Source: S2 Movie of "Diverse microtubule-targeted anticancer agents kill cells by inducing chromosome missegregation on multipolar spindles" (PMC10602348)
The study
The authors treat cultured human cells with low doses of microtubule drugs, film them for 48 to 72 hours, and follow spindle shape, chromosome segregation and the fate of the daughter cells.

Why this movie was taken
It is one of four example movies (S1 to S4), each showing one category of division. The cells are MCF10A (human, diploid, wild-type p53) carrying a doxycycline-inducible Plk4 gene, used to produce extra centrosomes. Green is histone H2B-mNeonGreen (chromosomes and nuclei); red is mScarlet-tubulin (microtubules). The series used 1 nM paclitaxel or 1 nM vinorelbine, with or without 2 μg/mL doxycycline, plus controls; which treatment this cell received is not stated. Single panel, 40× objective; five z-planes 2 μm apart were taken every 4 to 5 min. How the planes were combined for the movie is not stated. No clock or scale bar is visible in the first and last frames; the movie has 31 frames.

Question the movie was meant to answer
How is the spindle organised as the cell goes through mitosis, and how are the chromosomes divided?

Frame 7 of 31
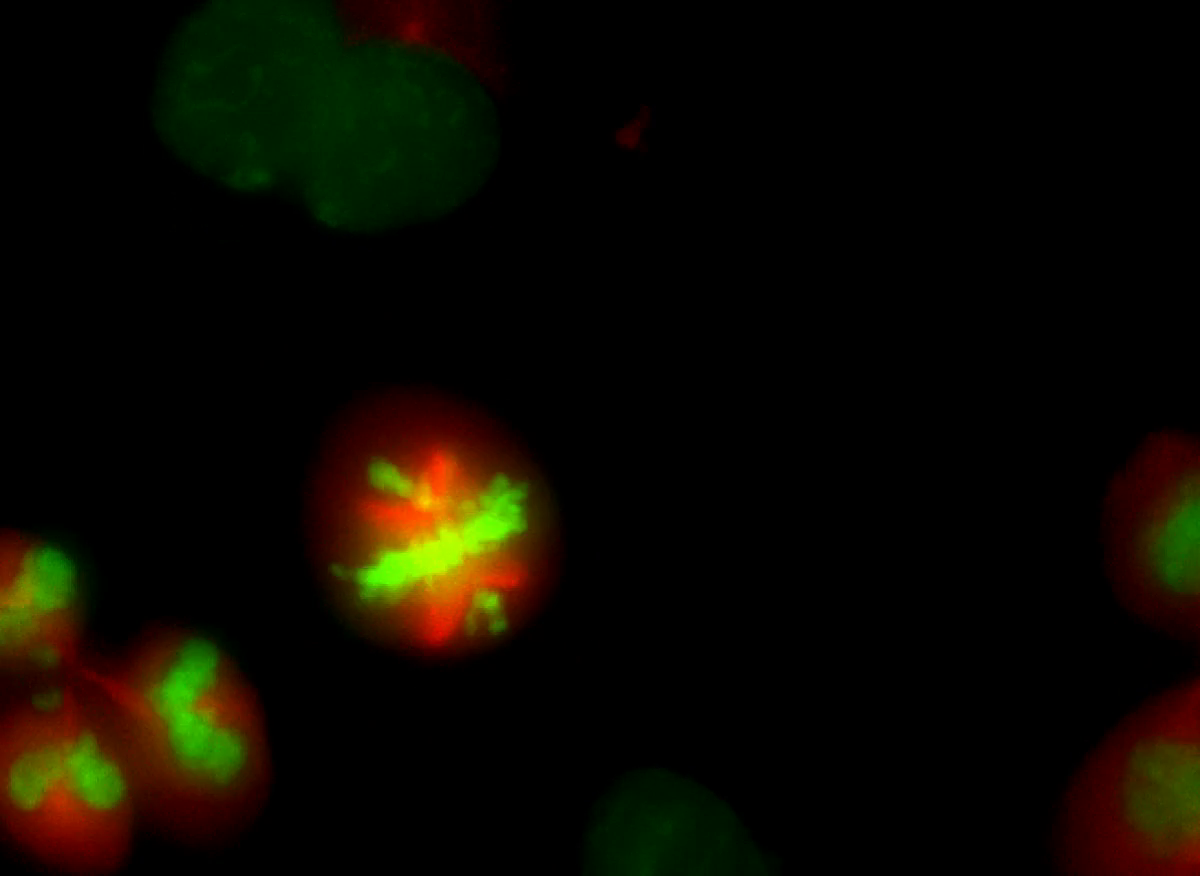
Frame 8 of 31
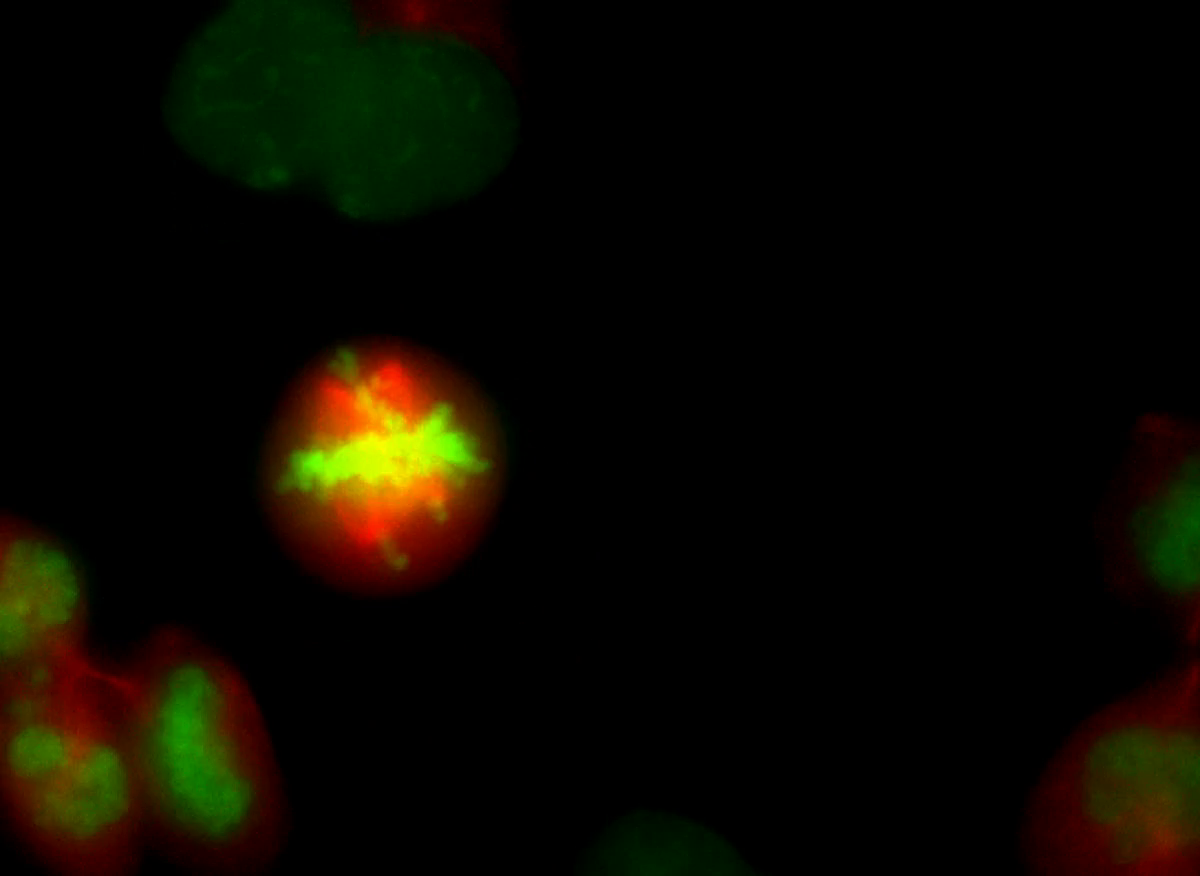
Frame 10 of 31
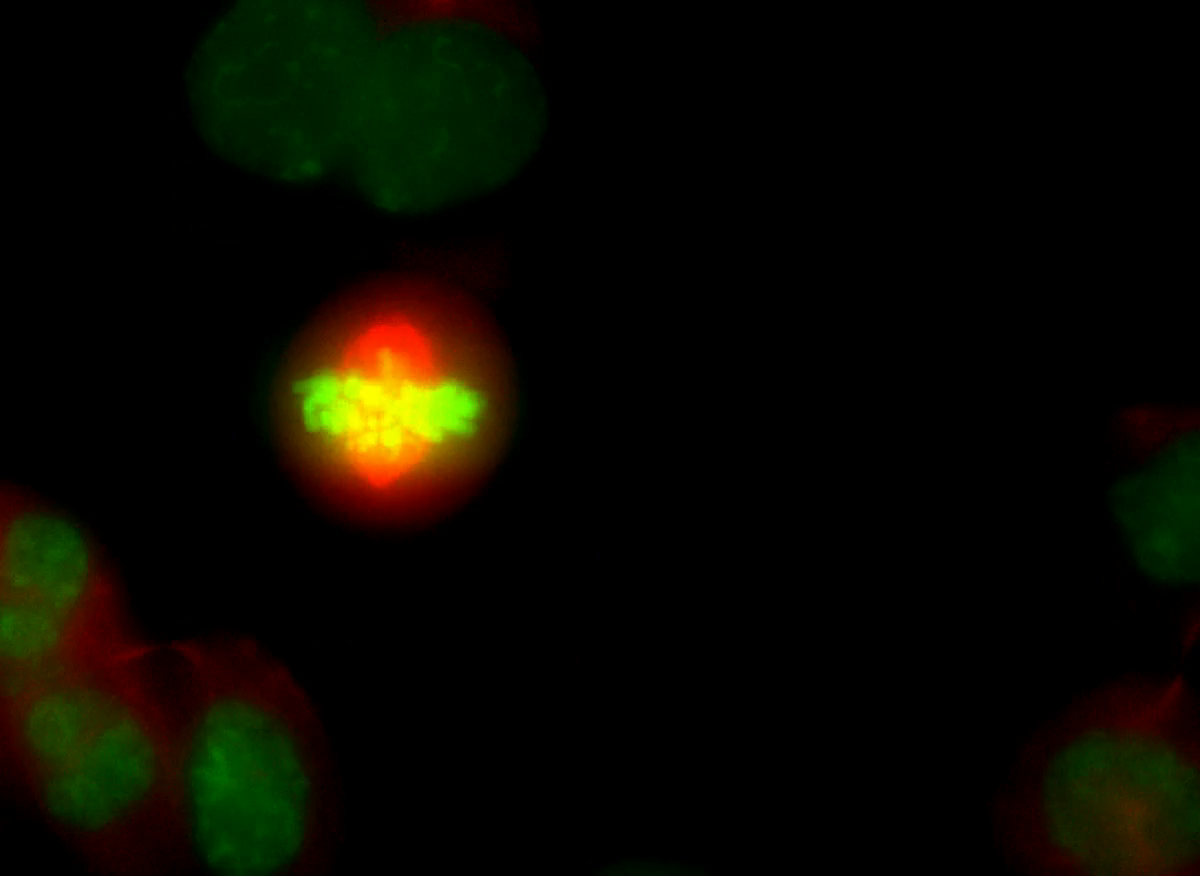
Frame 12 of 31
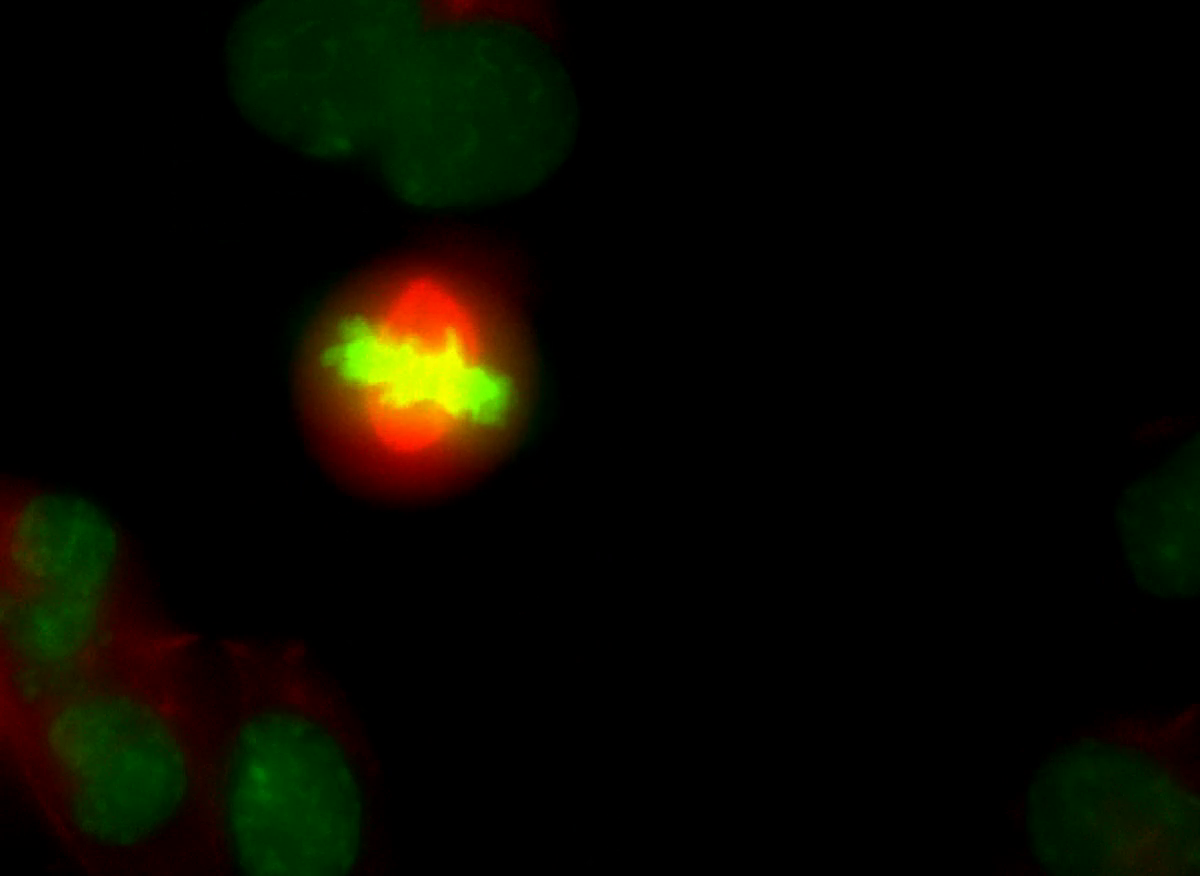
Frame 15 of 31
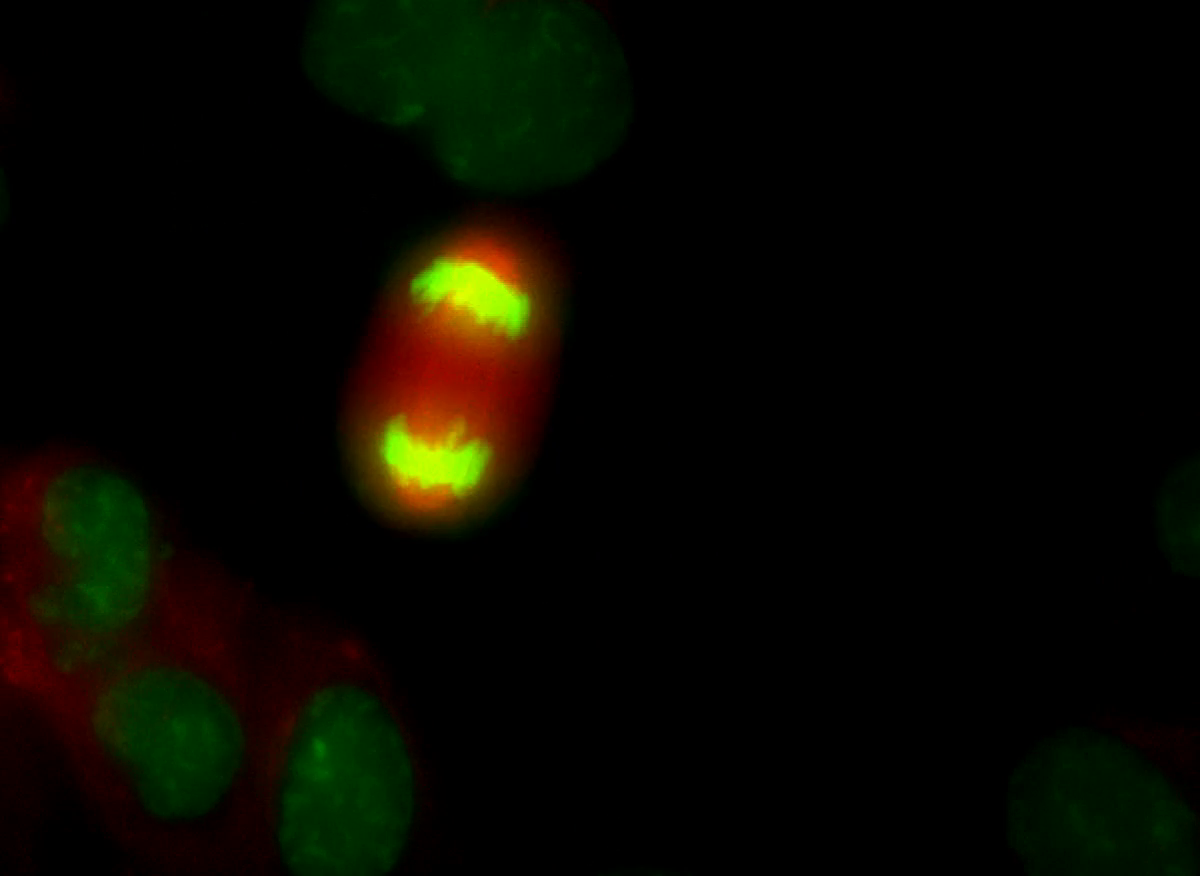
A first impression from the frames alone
The three furrows may not all have completed; two or more nuclei may share one cytoplasm. Seen: furrows squeeze the cell into three lobes (frames 6-7). Later the tubulin signal around the upper-left and middle nuclei looks continuous, with no visible border (frames 16-31). The dim H2B cluster starts against the upper-left nucleus, ends against the middle one (about frames 16-25), and crosses no visible boundary. The middle nucleus then travels toward the upper-left one. Known: furrows of multipolar divisions can regress and leave binucleate cells. Inference: chromatin that changes partner nucleus is easiest to explain in shared cytoplasm. The notes count three daughters, but abscission was never shown. If one furrow regressed, the ploidy and p53 outcome would differ from three aneuploid cells. Overlapping thin cells in the projection are the main alternative.

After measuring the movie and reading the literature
Two of three daughter nuclei may share cytoplasm
In the one three-way division that can be judged here, two of the three nuclei lie in what looks like one unbroken body of cytoplasm, but the movie cannot show whether a membrane separates them, and the paper already reports that about two thirds of such divisions fail to separate fully.

The test that would settle this, a membrane marker or separate z-planes, cannot be run on this file. What follows rests on one bystander family; none of the three other movies can be judged, because their tubulin is too faint between interphase daughters.

The lower-left cell divides three ways. At frames 6-7 it is squeezed into three lobes round a tubulin hub. I call the nuclei U (upper left), M (middle) and R (right).

Does tubulin run unbroken between U and M? By eye, yes. The dip between them (48 and 42 grey levels) is gone by frames 8-9 (69, 61), but the lobes flatten then and the U-R gap fills as well. The better evidence is a contrast: U-R shows an arch over a dark valley (frame 14: 54, 10, 19) and nothing like it is visible between U and M. Its limits are serious. The U-R valley is found in 4 of 8 frames sampled and none after frame 14. On the U-M axis, dips appear in 6 of 9 profiles at frames 14-16, over H2B that may exclude tubulin, and bright strips cross the axis to frame 24. They may be slits between nuclei; a membrane is not excluded.

The cluster did not simply start at U. Two small H2B bodies lie between the lobes at frames 6-7; later material reaches both nuclei, then only M in 9 of 9 measured frames from 22. Lagging chromatin can end on either side without exchange between finished cells. M does not travel toward U for most of the movie: 206 px at frame 17, 254 at 29, 235 at 31, while it leaves R. Late on, M has almost no red on its far side, which leans against shared cytoplasm, though clipped black levels give U and R empty sectors too.

Partial cytokinesis failure between U and M is my leading reading at 0.45, barely ahead of three overlapping flat daughters at 0.42. The cause is untested.

Either way the class of event is in the source paper: about 37% of tripolar divisions produce three daughters and the rest are plotted as partial cytokinesis failure, with examples, DNA content and survival. The nearest outside paper that I opened reports three cells fusing to two after chrysotile. What is left is a hint from one cropped cell that lagging chromatin marks the failing furrow; that is not a finding. Figs 1, 3 and 6 and s008 were not opened before the call limit.

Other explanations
1. Three separate but overlapping flat daughters, about 0.42. For: three deep furrows; 0.75 NA with z-planes combined in an unstated way; the known U-R border also fades to a slope by frames 15-16; dips on the U-M axis in 6 of 9 profiles at frames 14-16; from frame 26 M has almost no red on E, SE and S. Against: by eye no arch and valley between U and M at frames 9-14.
2. Separate daughters still joined by a chromatin-containing bridge, with the lagging chromatin collecting on M's side, about 0.12. For: the cluster begins in the midzone, so ending at M needs no exchange between finished cells. Against: no clear tubulin bridge on the U-M axis, though the bright strips there cannot be fully excluded as one.
3. R also shares the cytoplasm, about 0.01: arch, valley and later separation argue against.
4. Splice or repeated frames: excluded (frame differences 0.72-5.6). Display clipping is real and limits the late frames.

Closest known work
Nearest: PMC10602348 (source, opened): same cells, same outcome as a class. Left over: this single cell, and lagging chromatin in the plane of the suspected failed furrow, which I did not see in the passages read.
PMC4891019 (text opened; figures not viewed): chrysotile-treated cells; multipolar mitoses give 2-4 daughters 'often followed by cell fusion', including three cells followed by fusion to two. Same event; trigger and cells differ.
PMC6721694 (opened): heat stress, multipolar divisions, cytokinesis failure and fusion; cites work in which lagging chromosomes in the bridge are followed by furrow regression.
PMC3411112, PMC8699595 (listing only, not opened): chromatin in the division plane delays abscission.

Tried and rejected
Nuclear approach as evidence: rejected, U-M distance grows to frame 29 and falls only in the last two intervals. Red-green anticorrelation as proof that the bright strips are only slits: withdrawn, a membrane in a slit would give the same. Late tubulin rims to assign M to a cell: inconclusive, U and R also have zero sectors; the frame 14 and 17 rows merged U and M and were ignored. Centre-to-centre minima after about frame 9: unusable, they fall in nuclei or background. S3/S4 red channel as controls: too dark after mitosis. DNA shares against Fig 5D: not pressed, intensity is uncalibrated and the cell is cropped at anaphase.

